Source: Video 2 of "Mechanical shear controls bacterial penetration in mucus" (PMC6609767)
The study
The authors film swimming bacteria (Bacillus subtilis and Escherichia coli) in cow cervical mucus, collected from heifers in estrus, and ask how the organisation of the mucus, and mechanical stress applied to it, affect bacterial motility.

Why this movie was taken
It belongs to the parallel-plate experiments. A droplet of mucus and a droplet of Bacillus subtilis suspended in Terrific Broth (a Newtonian growth medium) are put in contact and squeezed between two glass slides about 10 µm apart, sealed by the spacer tape. The mucus drop lies towards the top left corner and the broth drop with bacteria towards the bottom right. Single-panel bright-field view, with no fluorescent marker or colour code. The strain in this movie is not stated; the related figure uses strain 1085, a mutant that almost never tumbles. Bright-field movies in the study were taken at 30 fps (20×) or 50 fps (60×); which applies here is not stated. No clock or scale bar is visible in the frames supplied.

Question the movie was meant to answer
How do the bacteria move, and in which directions, where the broth meets squeezed mucus?

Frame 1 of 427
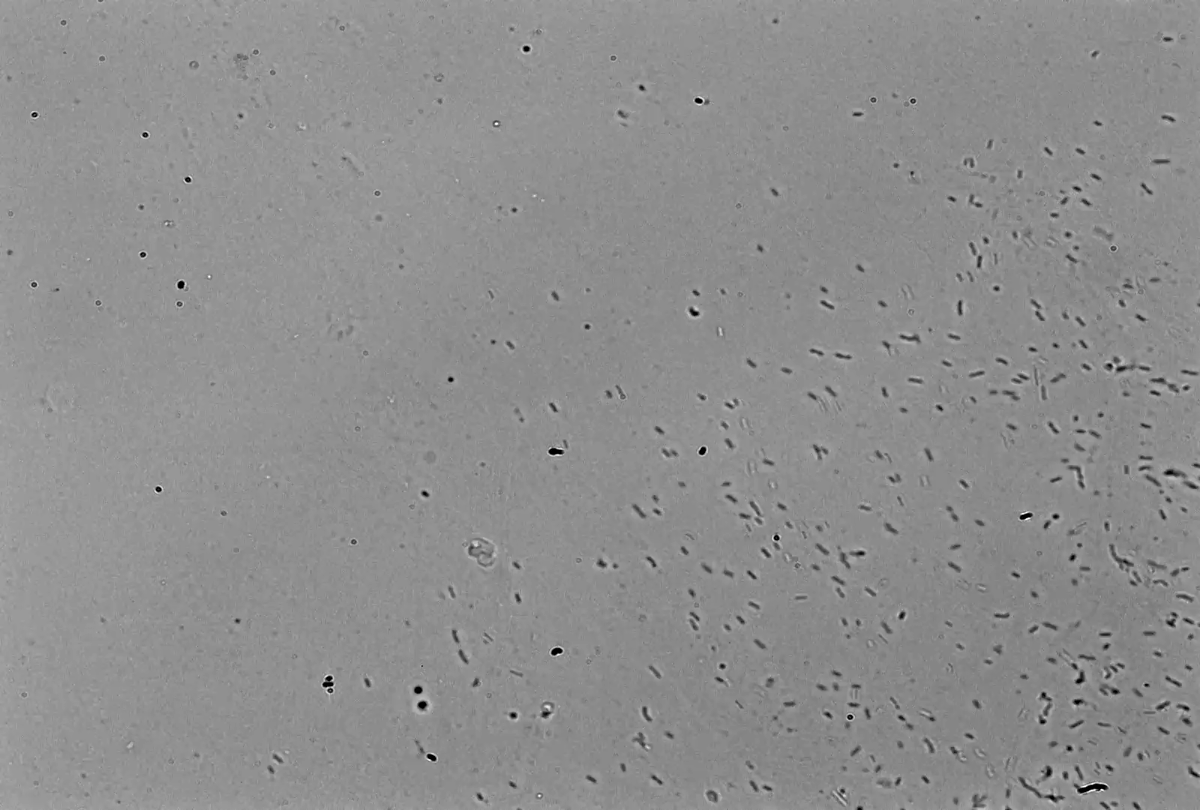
Swimming Bacillus subtilis cells meet cervical mucus here, in a gap only a few cell lengths deep. Each rod is driven by many flagella that bundle behind it; in broth, a thin Newtonian fluid, such a cell can swim in any direction. Estrous cervical mucus is a hydrated gel of very long mucin polymers, viscoelastic and, in the reproductive tract, soft enough for sperm to cross. If squeezing stretches and aligns those polymers, the gel could have an easy direction along the fibres and a hard one across them. The experiment asks whether the cells' paths reveal such a direction. The mucins themselves are invisible in bright field, so the bacteria act as the probes.

The population is still graded across the contact zone: cells are crowded on the broth side, including some doublets and short chains, and thin out to almost none deep in the mucus, where mostly round particles remain. Between them, many rods already lie roughly along the line joining the two drops, whereas orientations look more mixed in the dense broth region. That suggests guidance by aligned mucus, but flow during squeezing could also have oriented or carried them in. One frame cannot show which cells swim, or where the boundary precisely lies.

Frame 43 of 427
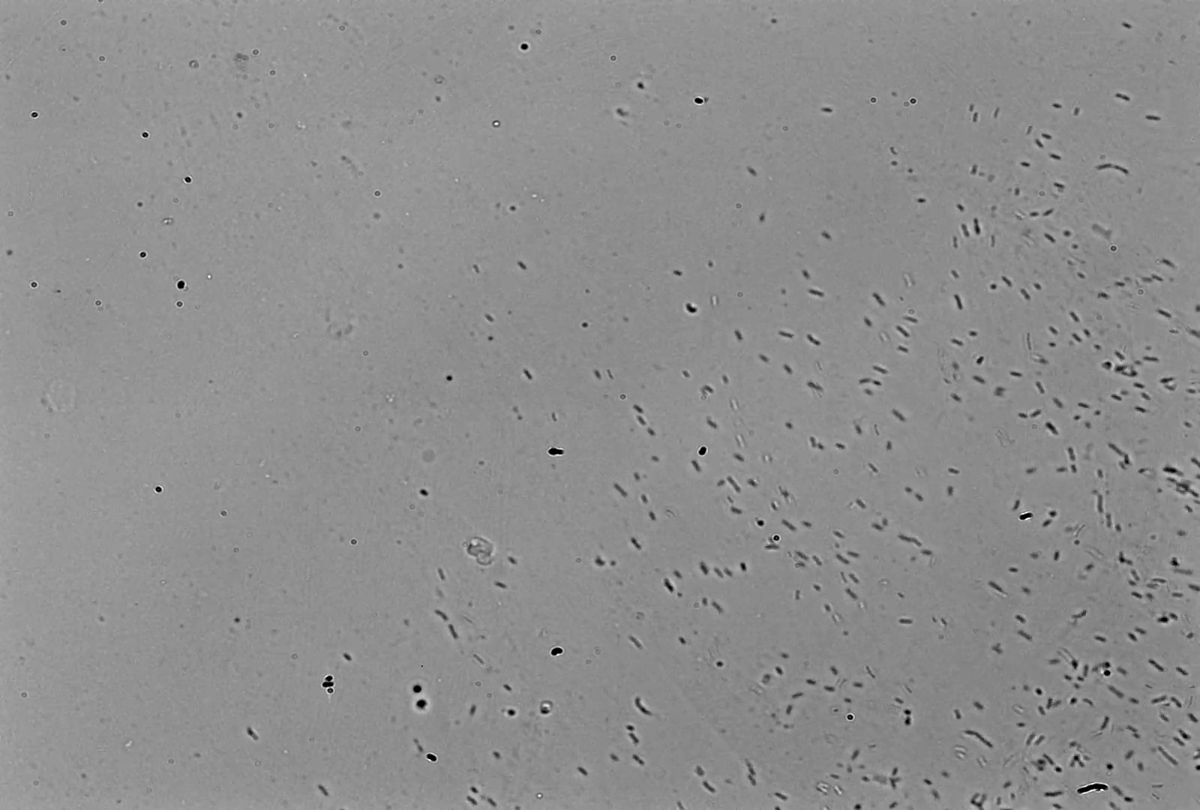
The bacteria in the contact zone are swimming into the mucus, and nearly all their paths share a direction. Rods at the leading edge advance two to three body lengths, each nearly along its own long axis, and a doublet deep in the zone moves lengthwise too. Some dark specks never move at all and may be dirt outside the sample, so they say nothing about flow. The particles that do move creep inward by only about 0.1–0.3 length, far too little for bulk flow to carry the cells.

Neighbours advance almost in parallel, while the shared heading shifts gradually across the interface. That fits swimmers guided by a locally aligned mucin network, probably with fibres resisting turns away from their axis. Rarely tumbling cells would also hold straight courses, but that alone would not give neighbours the same heading. Earlier orientation by squeezing flow remains possible.

There is one exception: a rod near the two large dark particles at the flank swims the other way, gaining about one and a half lengths toward the broth side. So the mucus does not enforce inward travel. On the broth side, cells rearrange more irregularly and transient clusters form and disperse, as expected where headings are less constrained.

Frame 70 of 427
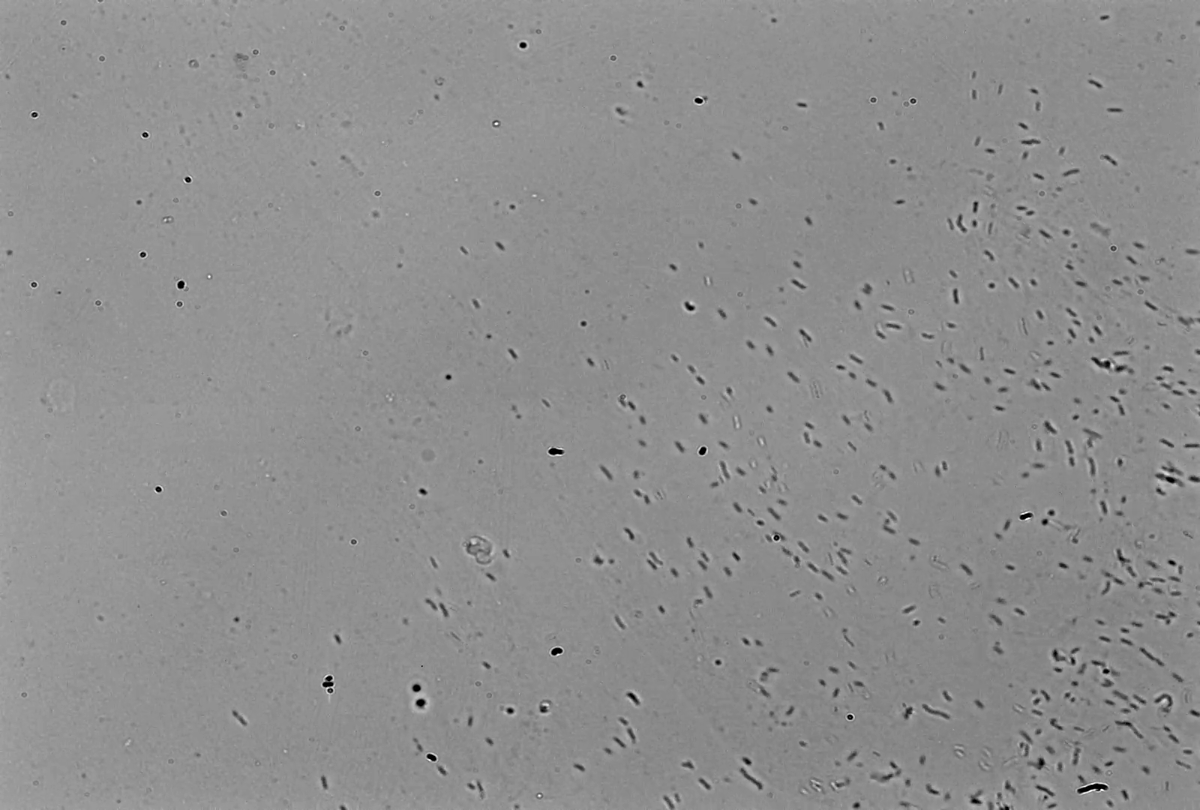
The bacteria keep advancing into the mucus along locally shared axes, with no visible reversals among the leading rods I can follow. Most gain another one to two body lengths lengthwise, while nearby round particles barely move, again favouring swimming over bulk flow. An aligned mucin mesh would explain why neighbours stay parallel: it probably yields more easily along its fibres and resists sideways turns.

Advance is not uniform. Several of the deepest cells cover less distance than rods at the far flank of the contact zone, perhaps because mucus resistance varies locally. Two cells travelling end to end now lie offset, so the "doublet" noted earlier was more likely two independent swimmers.

A minority near that flank point and move at a marked angle to their neighbours, so a single axis does not govern every cell; they may occupy another depth or a less ordered region. On the crowded broth side, headings remain mixed and one chain curls into a hook.

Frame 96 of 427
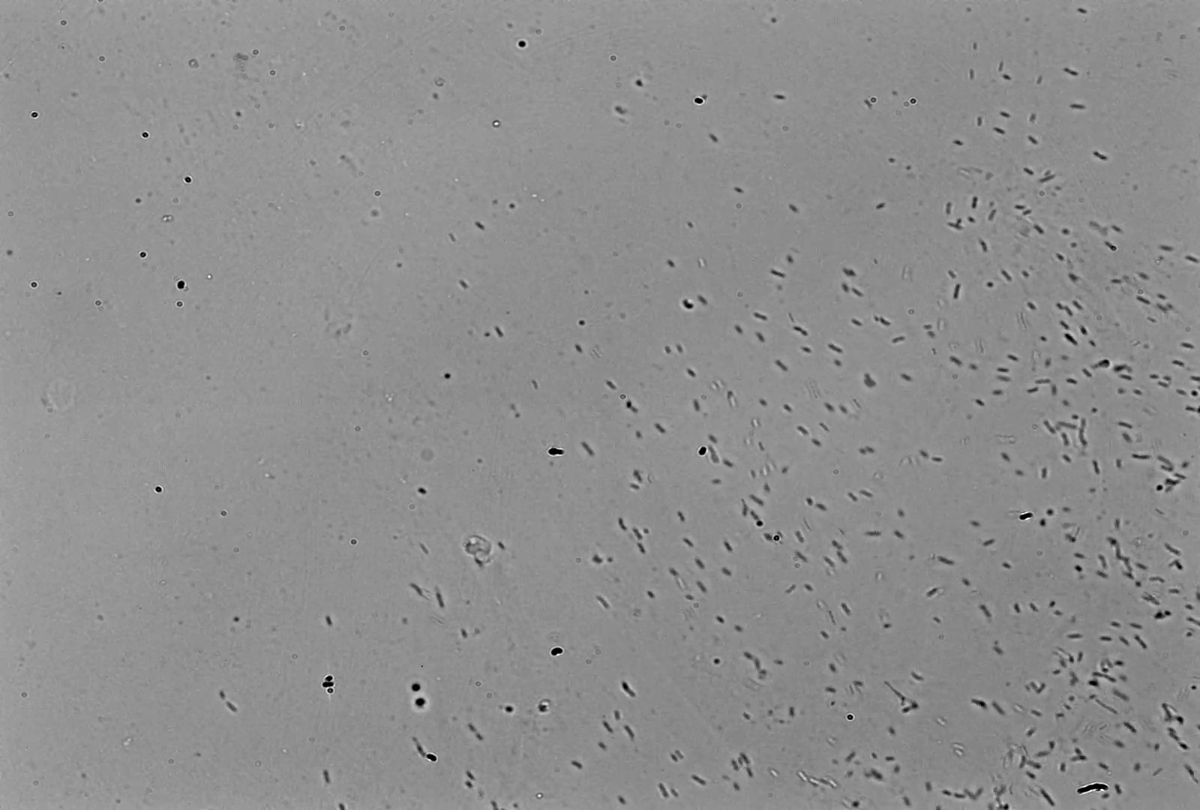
The leading bacteria keep pushing into the mucus without visible reversals. Most gain about one to two body lengths, and neighbours stay nearly parallel while round particles beside them shift by a fraction of a cell. If playback matches the study's recording rates, that is probably only several micrometres per second, slower than typical *B. subtilis* swimming in broth, as expected if the flagella work against a viscoelastic mucin mesh.

Drag or local obstruction seems to vary between cells: one of the deepest rods barely advances, whereas rods at the far flank cover up to about two lengths. The lone rod that has been heading back toward the broth moves less than half a length and ends almost touching an incoming neighbour.

In the crowded region, a bent chain slides past a nearly stationary neighbour and swings toward the mucus. A group of rods nearby also advances side by side, at a steeper angle than the leaders. So the earlier description of broth-side headings as simply mixed was too broad. Local order reaches into this region, perhaps through intruding mucus strands, although crowding alone can also align rods.

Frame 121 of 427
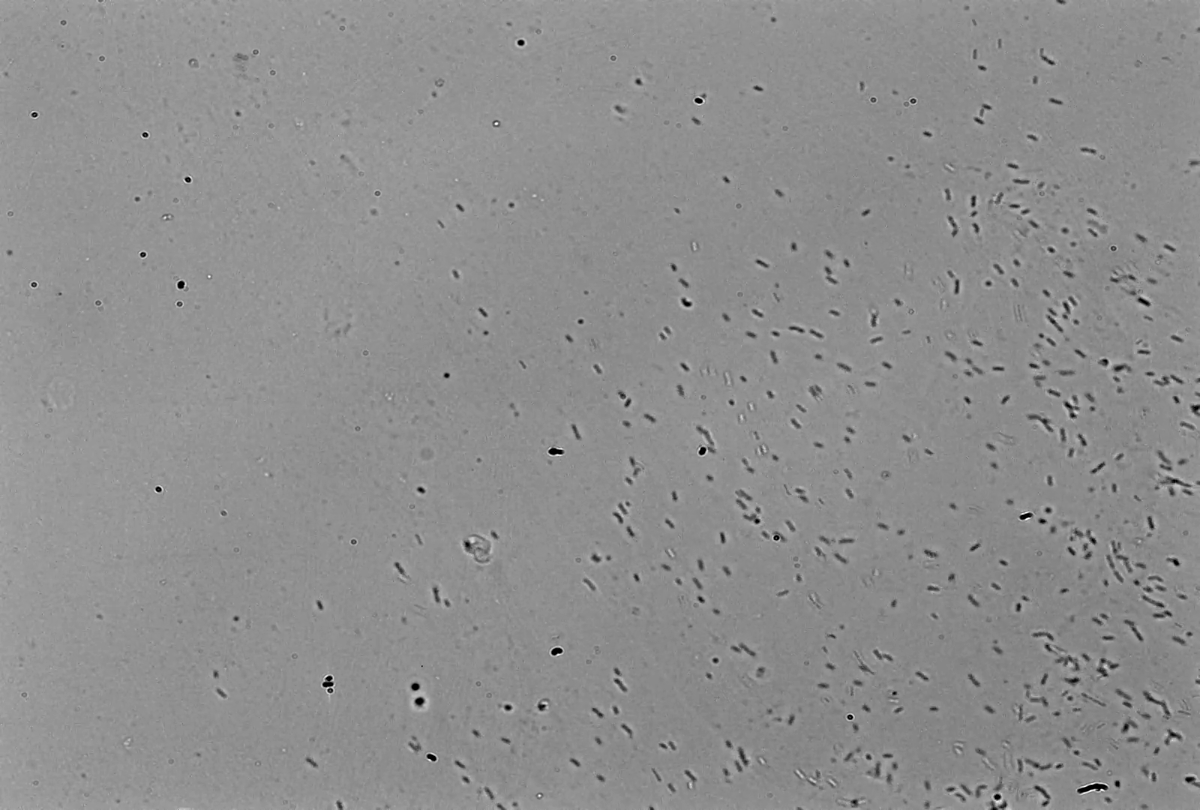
Mucus appears to hold back the fastest bacteria. Most leaders again gain one to one and a half body lengths, whereas a rod nearer the broth covers about four over the same interval, heading steadily into the mucus. Across the field, the quickest tenth of rods gains about three lengths near the broth but only about two deep in the mucus, though typical rods differ little. The bent chain also slides lengthwise at roughly twice the leaders' pace. This would fit mucin concentration, and so drag on the body and flagella, rising across the contact zone; position in the gap or cell-to-cell differences in propulsion could contribute.

Leaders keep nearly parallel courses, and I see no clear reversal among them. At the flank, the opposing rod and the incoming one touch and cross, and one of the two leaves lengthwise toward the broth by about two lengths, faster than its inward-swimming neighbours. So a cell can travel either way here.

One deep rod hardly advances, so local obstruction still seems likely. Beside the large round body, a dark spot shifts along its edge by about as much as neighbouring rods advance. That is probably a bacterium passing over or under it without being turned aside.

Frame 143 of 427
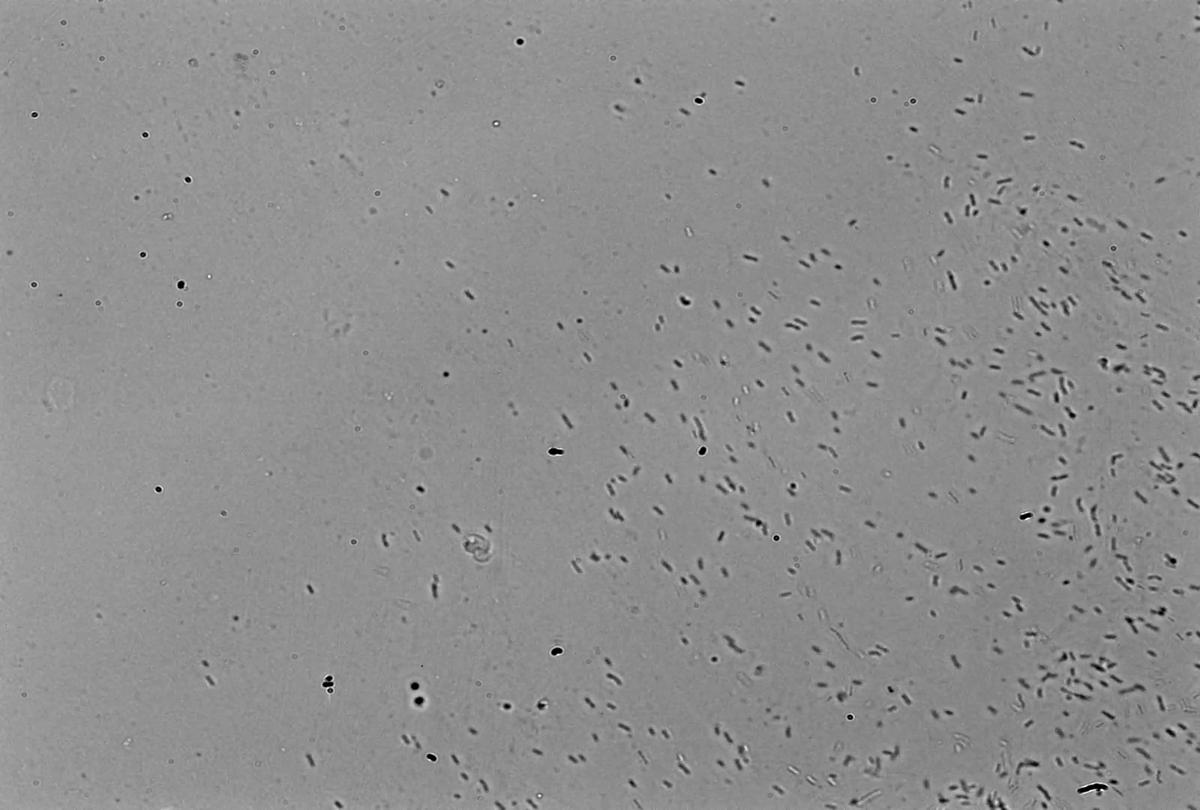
The mucus slows cells unevenly, on top of the drop in speed between broth and mucus. Deep in the contact zone, a closely spaced pair of rods advances two to three body lengths, while a neighbouring pair just a few lengths away gains less than one. Other leaders keep to about one to two lengths, without visible reversals. The quickest rods still cover three to four lengths near the broth and about two in the deep zone, so a broad increase in drag remains likely. The contrast between neighbours adds local differences in the mucin mesh, perhaps pores or weaker tracks, although differences in propulsion or position in the gap could contribute.

The dark spot at the large round body now lies clear of it on the mucus side as a separate rod, supporting the idea that a bacterium was passing over or under.

Nearer the broth, a loose file of rods pushes roughly four lengths past a fixed particle, on a steeper course than the leaders. So several cells can hold a local axis there, at higher speed, which would fit mucus strands reaching into the broth; crowding or following in another cell's wake remains possible. At the opposite flank, the outward-bound rod gains more than two further lengths toward the broth.

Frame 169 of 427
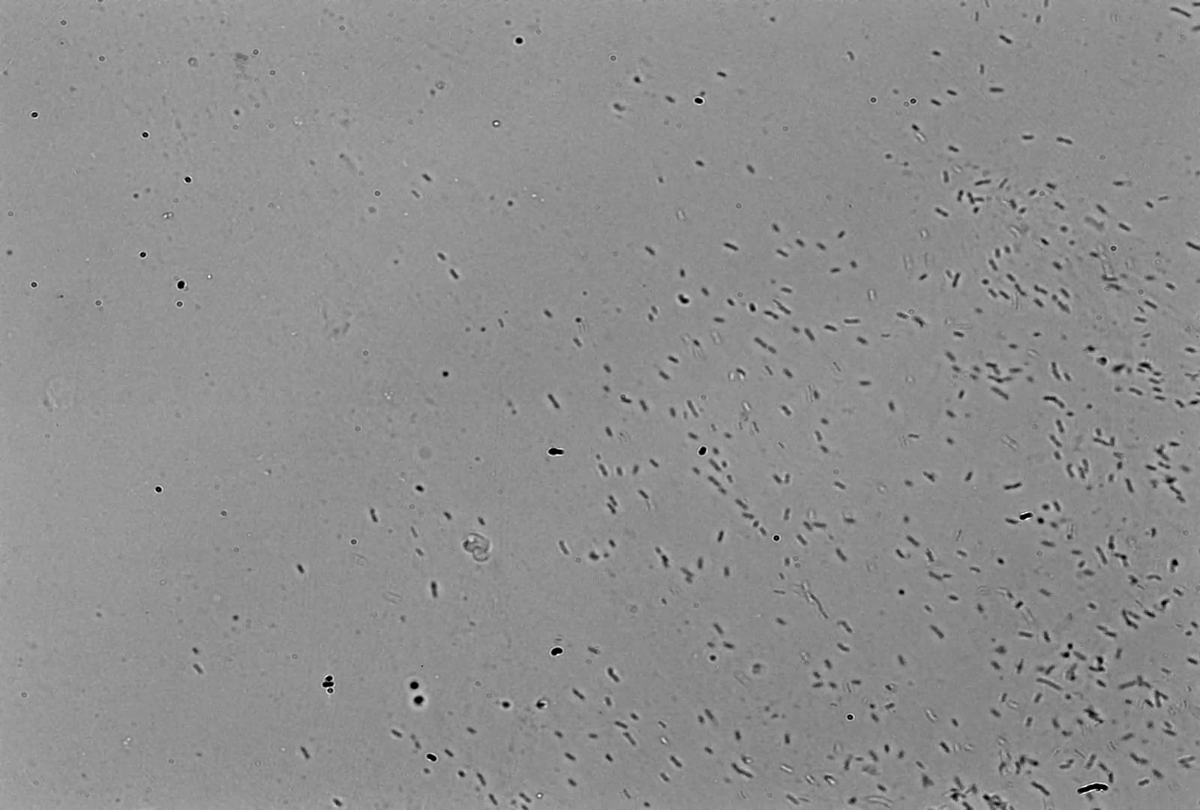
The bacteria now look as if some of them share tracks in the mucus. Midway across the contact zone, about five rods lie nearly end to end in a file that follows the local heading, where they were less neatly lined up before. Aligned mucin bundles could channel successive cells this way, or a leading cell could loosen the mesh for followers; wake-following and chance overlap remain possible.

In a deep pair, the trailing rod advances nearly two body lengths while its leader gains about one, narrowing the gap. Nearby round particles stay fixed, so flow is unlikely to explain the difference. Another deep rod makes essentially no net progress, consistent with local trapping or adhesion.

Nearer the broth, a long, thin filament or chain slides lengthwise by most of its own length and flexes slightly. Its long body would favour a straight course even without guidance, but its heading matches that of shorter neighbours. I see no clear reversals among the leaders.

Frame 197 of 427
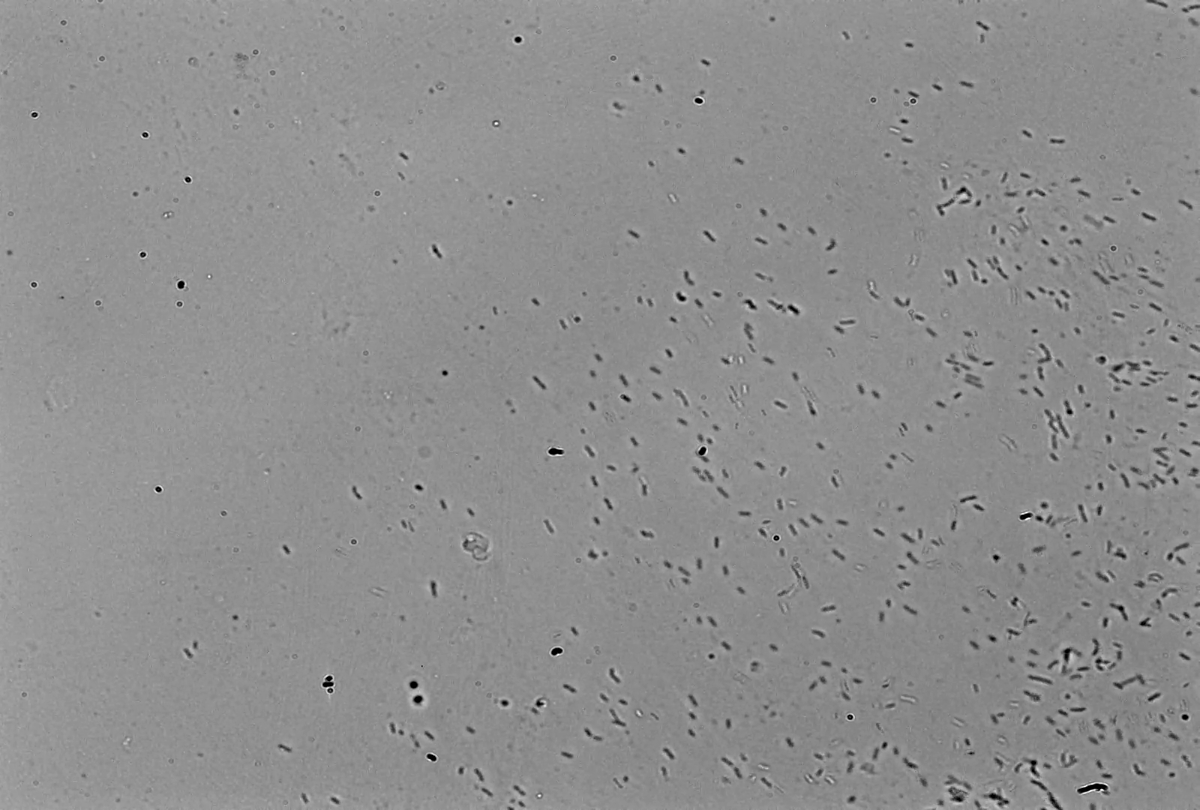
Followers are now catching slower leaders in the mucus. In one deep pair, the rear rod has closed up until the two lie almost end to end on a shared heading; in another, the follower draws alongside a leader that barely moves. So some paths look narrow while others leave room to pass, consistent with an uneven mucin mesh. The five-rod file has lost its neat line near a fixed particle, which weakens the case for a lasting track.

Most leaders still gain one to two body lengths without visible reversals, but one of the deepest visibly turns away from its earlier axis, so guidance there is not absolute. The stalled deep rod has not moved, favouring adhesion or trapping.

Nearer the broth, a side-by-side group moves steeply toward the mucus for about two lengths and compacts, whereas a nearby rod cuts obliquely across that heading. Crowding probably supplies some of this alignment. The long "filament" now looks like at least two thin cells crossing, perhaps at different depths.

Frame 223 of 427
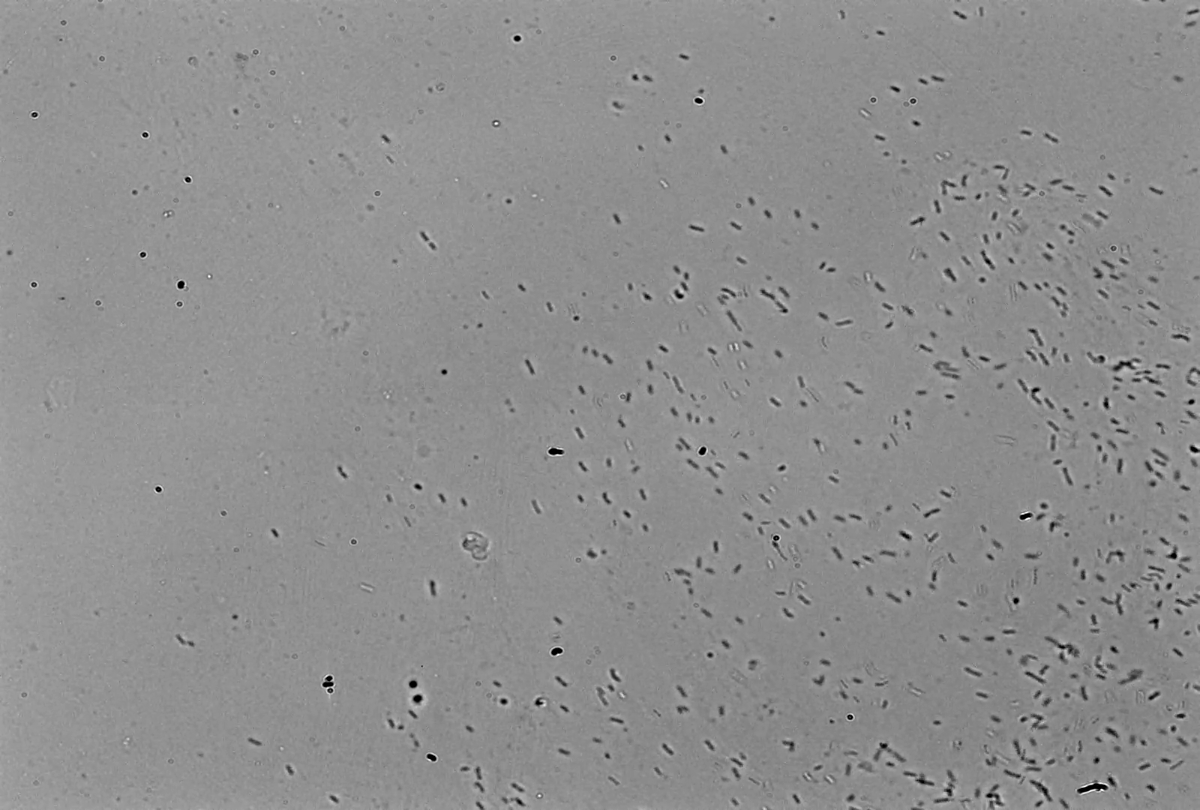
The deep bacteria keep penetrating the mucus in single file rather than pushing past one another. The end-to-end pair that had just closed up advances about one and a half body lengths as a unit. The follower's slowing to its leader's pace would suit a narrow path between mucins, although the two cells could simply be stuck together. A deeper side-by-side pair has rearranged into a bent, nearly end-to-end one, so its turn away from the common axis was probably brief.

Most leaders gain one and a half to two lengths without visible reversals. Two neighbouring deep rods move well but on clearly different headings, suggesting that fibre direction can change over a few cell lengths. The stalled rod remains put.

Nearer the broth, the compact steep group draws out into a loose curved file: front cells take the shallower heading of the contact zone while rear cells stay steep. Entry into more ordered mucus could turn them, though cells following one another would look similar. Nearby clusters continue to break and reform.

